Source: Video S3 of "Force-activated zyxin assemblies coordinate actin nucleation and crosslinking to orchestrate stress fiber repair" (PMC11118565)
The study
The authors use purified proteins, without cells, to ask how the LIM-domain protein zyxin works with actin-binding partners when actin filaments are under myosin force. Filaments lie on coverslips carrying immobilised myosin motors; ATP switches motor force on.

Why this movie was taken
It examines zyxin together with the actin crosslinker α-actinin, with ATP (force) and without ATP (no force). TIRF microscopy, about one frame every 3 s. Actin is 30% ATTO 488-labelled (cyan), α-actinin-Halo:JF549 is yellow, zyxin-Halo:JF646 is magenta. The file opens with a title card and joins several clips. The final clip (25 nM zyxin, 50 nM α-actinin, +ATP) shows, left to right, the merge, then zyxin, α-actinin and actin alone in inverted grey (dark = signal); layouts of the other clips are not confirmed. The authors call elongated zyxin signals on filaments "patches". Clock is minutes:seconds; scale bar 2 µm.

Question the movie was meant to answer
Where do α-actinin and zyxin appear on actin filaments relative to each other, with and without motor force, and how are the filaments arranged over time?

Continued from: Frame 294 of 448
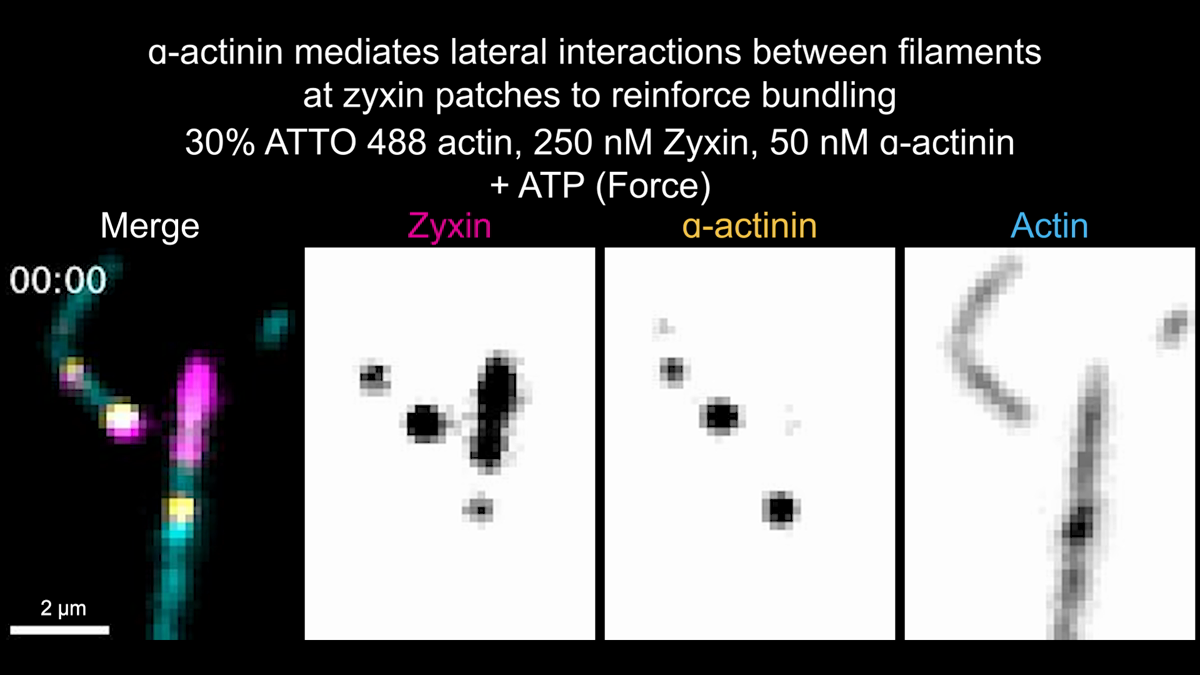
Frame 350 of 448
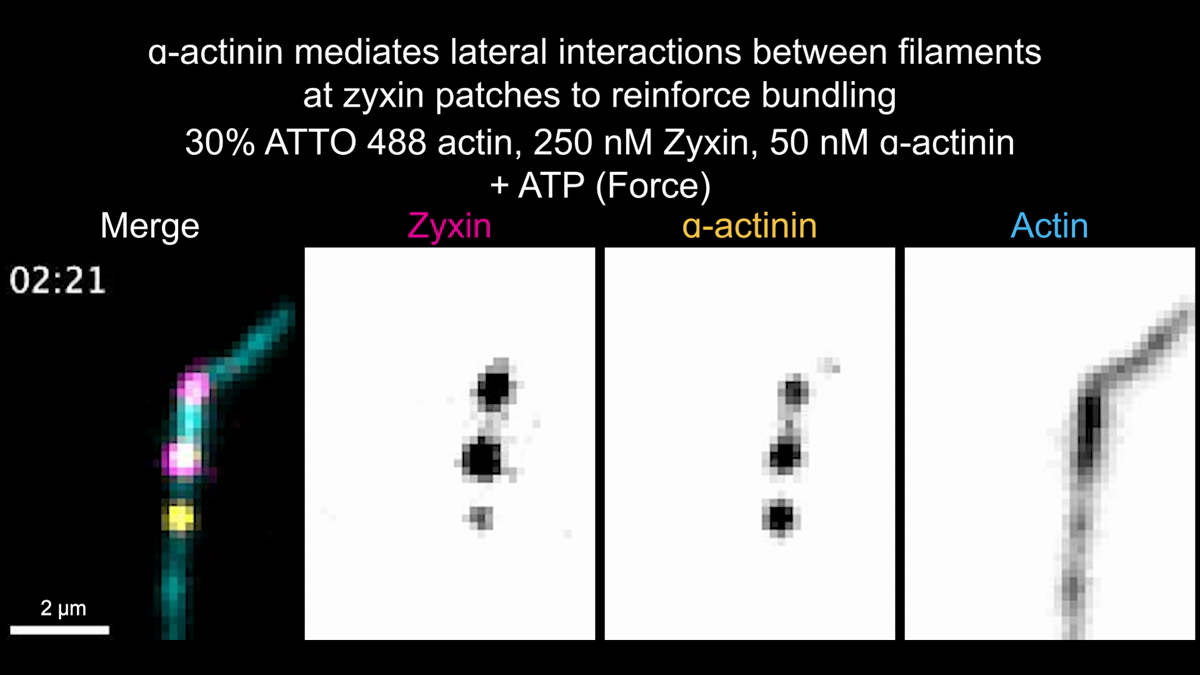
The zyxin patch captures the neighbouring filament on a second contact, and the two then zip together between zyxin–α-actinin clusters. The curved filament straightens and its marked tip reaches the patch from 00:09, but by 00:24 the tip has dimmed in actin, α-actinin and zyxin and a gap reopens, so this first contact slips or the tip lifts out of the imaged layer. At 00:36 the tip is back with α-actinin, and a strong α-actinin cluster and denser actin hold the contact from 00:45.

The second zyxin–α-actinin spot then travels inward, and by 01:09 the incoming filament lies along the patch as a denser actin segment. The two α-actinin clusters are about 1.3–1.4 µm apart before contact and 1.25 µm apart afterwards, so they probably came in with the filament and now mark the ends of the overlap. α-Actinin therefore need not be recruited to the patch afterwards; zyxin there may instead catch a filament that already carries crosslinker.

From 01:24 zyxin clears from the middle of the overlap and from the patch's outer end, but stays at both ends of the overlap with α-actinin. Sharing load may have relaxed that stretch, though α-actinin could also have displaced zyxin. The overlap holds even as the free arm swings to the opposite side by 02:21.

At the lower α-actinin punctum, which has little zyxin, a short actin piece leaves by 00:36, so α-actinin alone did not retain it.

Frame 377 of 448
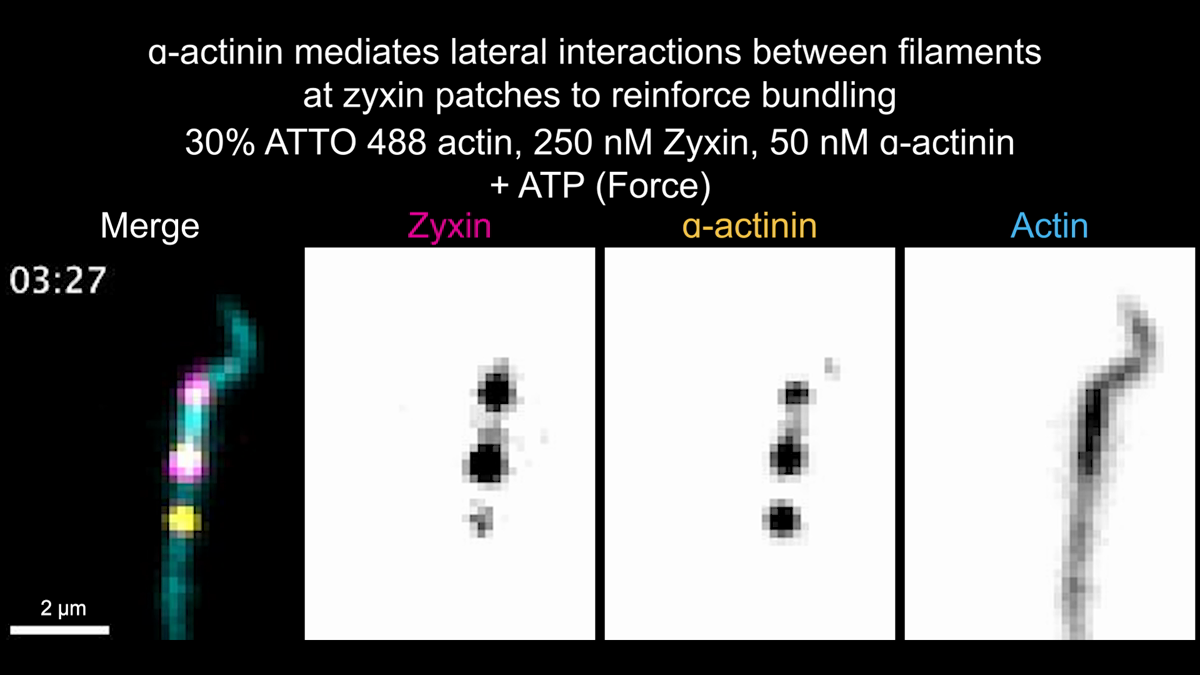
The zyxin–α-actinin junction acts as a firm clamp: the two filaments stay paired while the free arm bends against it again and again. The arm is nearly straight at 02:33, S-shaped at 02:45, straight at 02:54, S-shaped at 03:06 and hooked by 03:27, yet the α-actinin clusters at the two ends of the overlap stay about 1.2–1.3 µm apart, so the filaments are not visibly sliding past each other.

Bends this tight are unlikely from thermal motion alone in a filament as stiff as actin, so myosin probably grips the outer arm intermittently and pushes it toward the fixed overlap, buckling it. In simulations of filaments pinned at one end over motors, motor pushing likewise makes the free part bend and beat (PMC12056559). From 03:09 to 03:24 the arm's base cannot be seen while a dimmer outer part stays in view, but the arm is continuous again at 03:27. It probably arched out of the thin TIRF layer rather than breaking and rejoining.

Zyxin and α-actinin persist at both ends of the overlap. Weak zyxin also remains between them, so the clearing I described was incomplete. The arm gains no zyxin patch, as expected if it is slack or compressed rather than tensed.

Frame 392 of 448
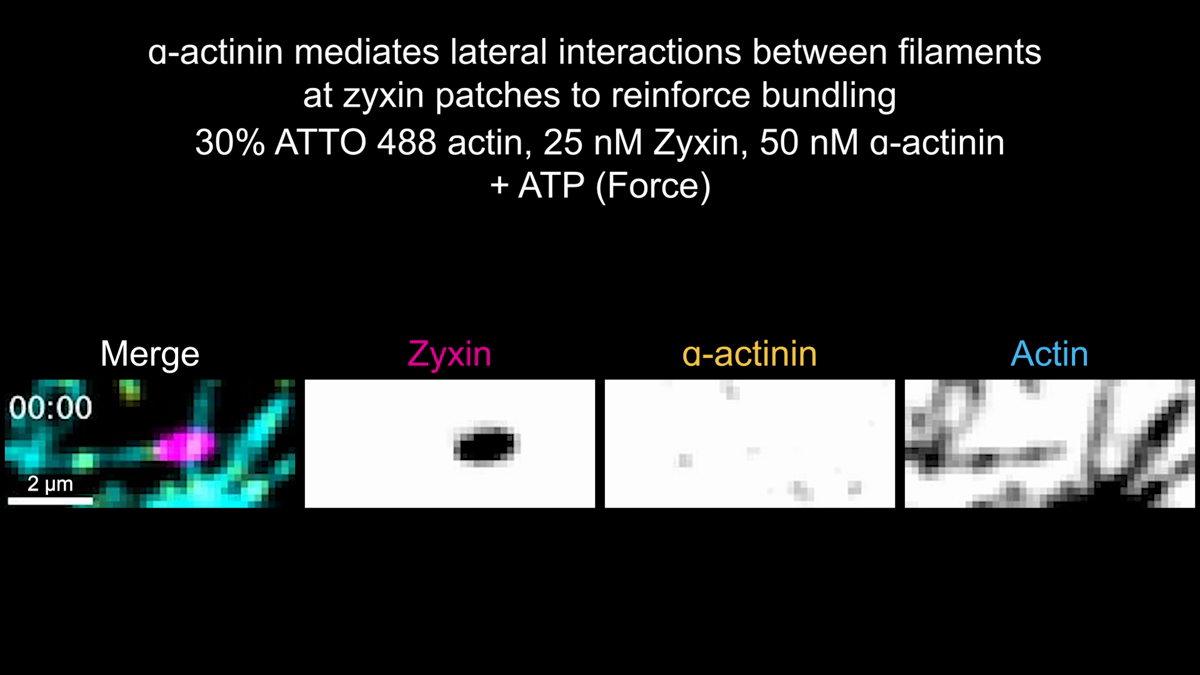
Zyxin can form an elongated patch with little α-actinin at the lower zyxin concentration, as it also did at the lower focus of the first clip. This is a separate ATP experiment with 25 nM zyxin, so the clamped pair has not come apart. At 00:00 one strong patch about 1.5 µm long starts at the tip of a straight filament and reaches a neighbouring filament that runs steeply across its path. A long patch therefore does not need 250 nM zyxin, and this fits LIM domains binding tensed actin, though one frame cannot show load.

Actin between the tip and the neighbour is barely detectable. Zyxin may mark a thin or poorly visible strand there, or a junction where the filaments meet, so bridging is not established.

α-Actinin is sparse: a faint punctum lies further back on the straight filament, a fainter one at the patch's near edge, and others on the denser actin nearby. It probably is not what holds this zyxin, and whether it joins later remains to be seen.

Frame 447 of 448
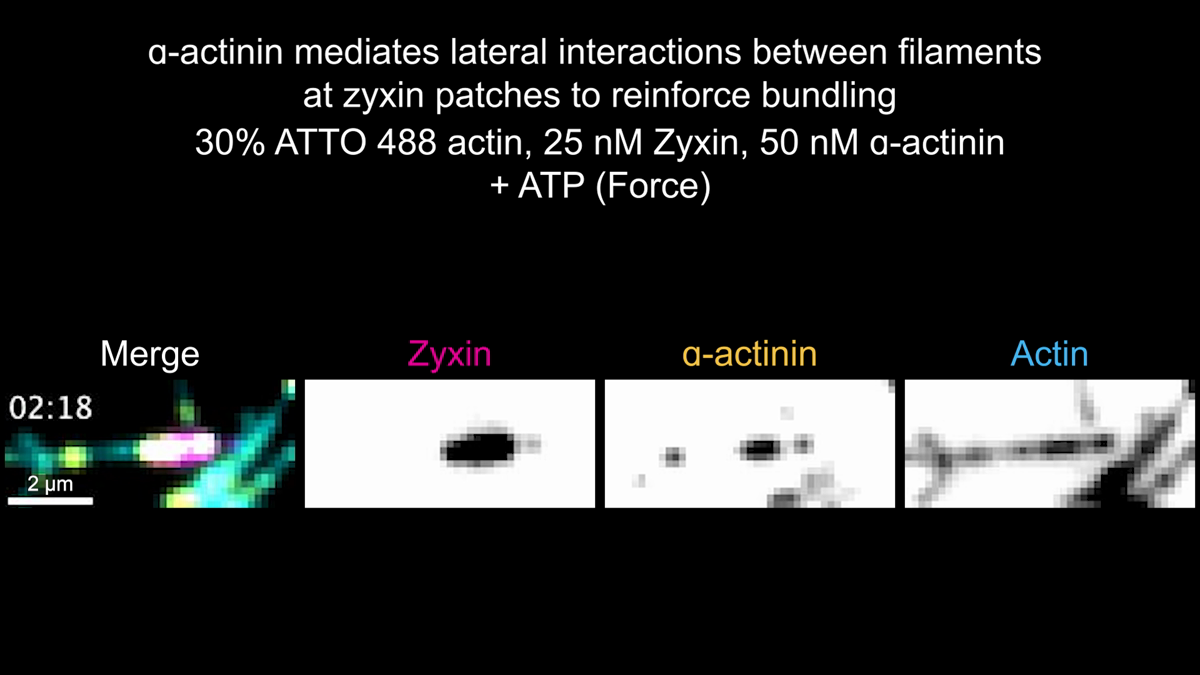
Zyxin holds the place where actin gathers, and α-actinin fills in as the filaments align. A short α-actinin-bearing filament touches the patch by 00:21, and the steep neighbour is displaced by 00:45, while α-actinin inside the patch is still weak. By 01:06 actin is folding onto the patch and α-actinin is rising there; by 01:33 the patch holds a dense, straight actin segment, with α-actinin stretched along part of it and strong through 02:18.

Zyxin therefore probably makes the first contact, and α-actinin then crosslinks the filaments laterally. The incoming actin also carries α-actinin and offers more sites, so recruitment by zyxin is not the only possible source. The punctum further back on the straight filament persists without zyxin or similar bundling.

Zyxin remains throughout the patch, so my idea that α-actinin or load sharing clears it is not general. By 02:18 another thin filament with an α-actinin spot reaches the patch, though its capture is not yet shown.

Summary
Myosin motors pull on actin while zyxin and α-actinin bind it in different ways. With ATP and 25 nM zyxin, zyxin began at 00:00 as a few patches, the main pair at a fork, while α-actinin was widespread. The forked filament parted at 02:33, and its zyxin vanished in the same 3 s step while α-actinin stayed on one piece. Zyxin then formed a tail at the opposite severed end (02:39–02:54), and by 04:39 mostly short, α-actinin-bearing rods remained. Actin signal fell about 70% in five minutes, against about 29% without ATP. Without ATP, α-actinin coated the network by 02:21, zyxin formed only compact, flickering spots, and the filaments barely moved.

Two close-ups with ATP showed patches gathering actin. At 250 nM zyxin, a filament already carrying zyxin–α-actinin clusters touched a patch about 2 µm long, lost contact by 00:24, returned at 00:36 and lay paired by 01:09. The pairing held through 03:27 while the free arm buckled. At 25 nM, a patch gained actin by about 01:03 and α-actinin more slowly, to a plateau by 01:39. Zyxin probably marks where filaments are caught, and α-actinin, recruited or brought in with the filament, adds a firmer hold.

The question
Partly answered. With ATP, elongated zyxin patches can form with little α-actinin (frames 135, 294 and 392). α-Actinin strengthens within a patch as filaments align (frame 447), or arrives on the incoming filament and marks the ends of the overlap (frame 350). Without ATP, zyxin appears only as compact spots, several landing together with α-actinin and others joining α-actinin already there, and no new bundles form (frames 215–278). α-Actinin binds actin in both conditions, usually without zyxin; without ATP roughly one punctum in six was ever matched.

Force itself is not measured, and ATP also changes filament movement and encounters. The authors' companion Video S1, with zyxin and no α-actinin, also shows zyxin bridging broken fragments, so α-actinin is not needed for patches. Only two bundling events are shown here, without matched zyxin-free or α-actinin-free controls, so the need for each protein in bundling remains unproven. Overlap also did not always stabilise a junction (frame 135).

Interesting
1. Without ATP, zyxin and α-actinin rose in the same 3 s step at two sites (01:24, 01:30) and almost together at a third (03:00), so they may land as preassembled clusters. The reverse order also occurs: α-actinin joined a standing zyxin cluster at 04:09. Moderately sure; few events. The authors' Video S4 shows both proteins sharing droplets, but at 1 µM and with VASP. Test with a zyxin mutant unable to bind α-actinin, and by counting molecules at landing.

2. With ATP, zyxin vanished within 3 s as actin connections came apart (02:12, 02:33, 04:12), then rebuilt at one severed end beyond visible actin and without α-actinin. All-or-none loss suggests that a patch depends on tension throughout. Sure of the timing, less of the cause; zyxin might also stick to the glass. Test by cutting a loaded filament at a chosen moment and imaging zyxin faster.

3. At 250 nM, zyxin thinned in the middle of the paired segment from 01:24 but stayed at both ends. Load sharing may relax the middle, or α-actinin may displace zyxin. Low confidence, since the 25 nM patch stayed filled. Test by pulling filament pairs in an optical trap while varying α-actinin.

4. The free arm bent and straightened repeatedly between 02:33 and 03:27 while the clusters bounding the overlap stayed about 1.2–1.3 µm apart and the arm gained no zyxin patch. The junction may resist sliding, and zyxin may ignore slack or compressed actin. Fairly sure of the bending, less sure of the cause; myosin binding beneath could also hold the overlap. Test by bending and pulling pairs away from myosin, with and without each protein.

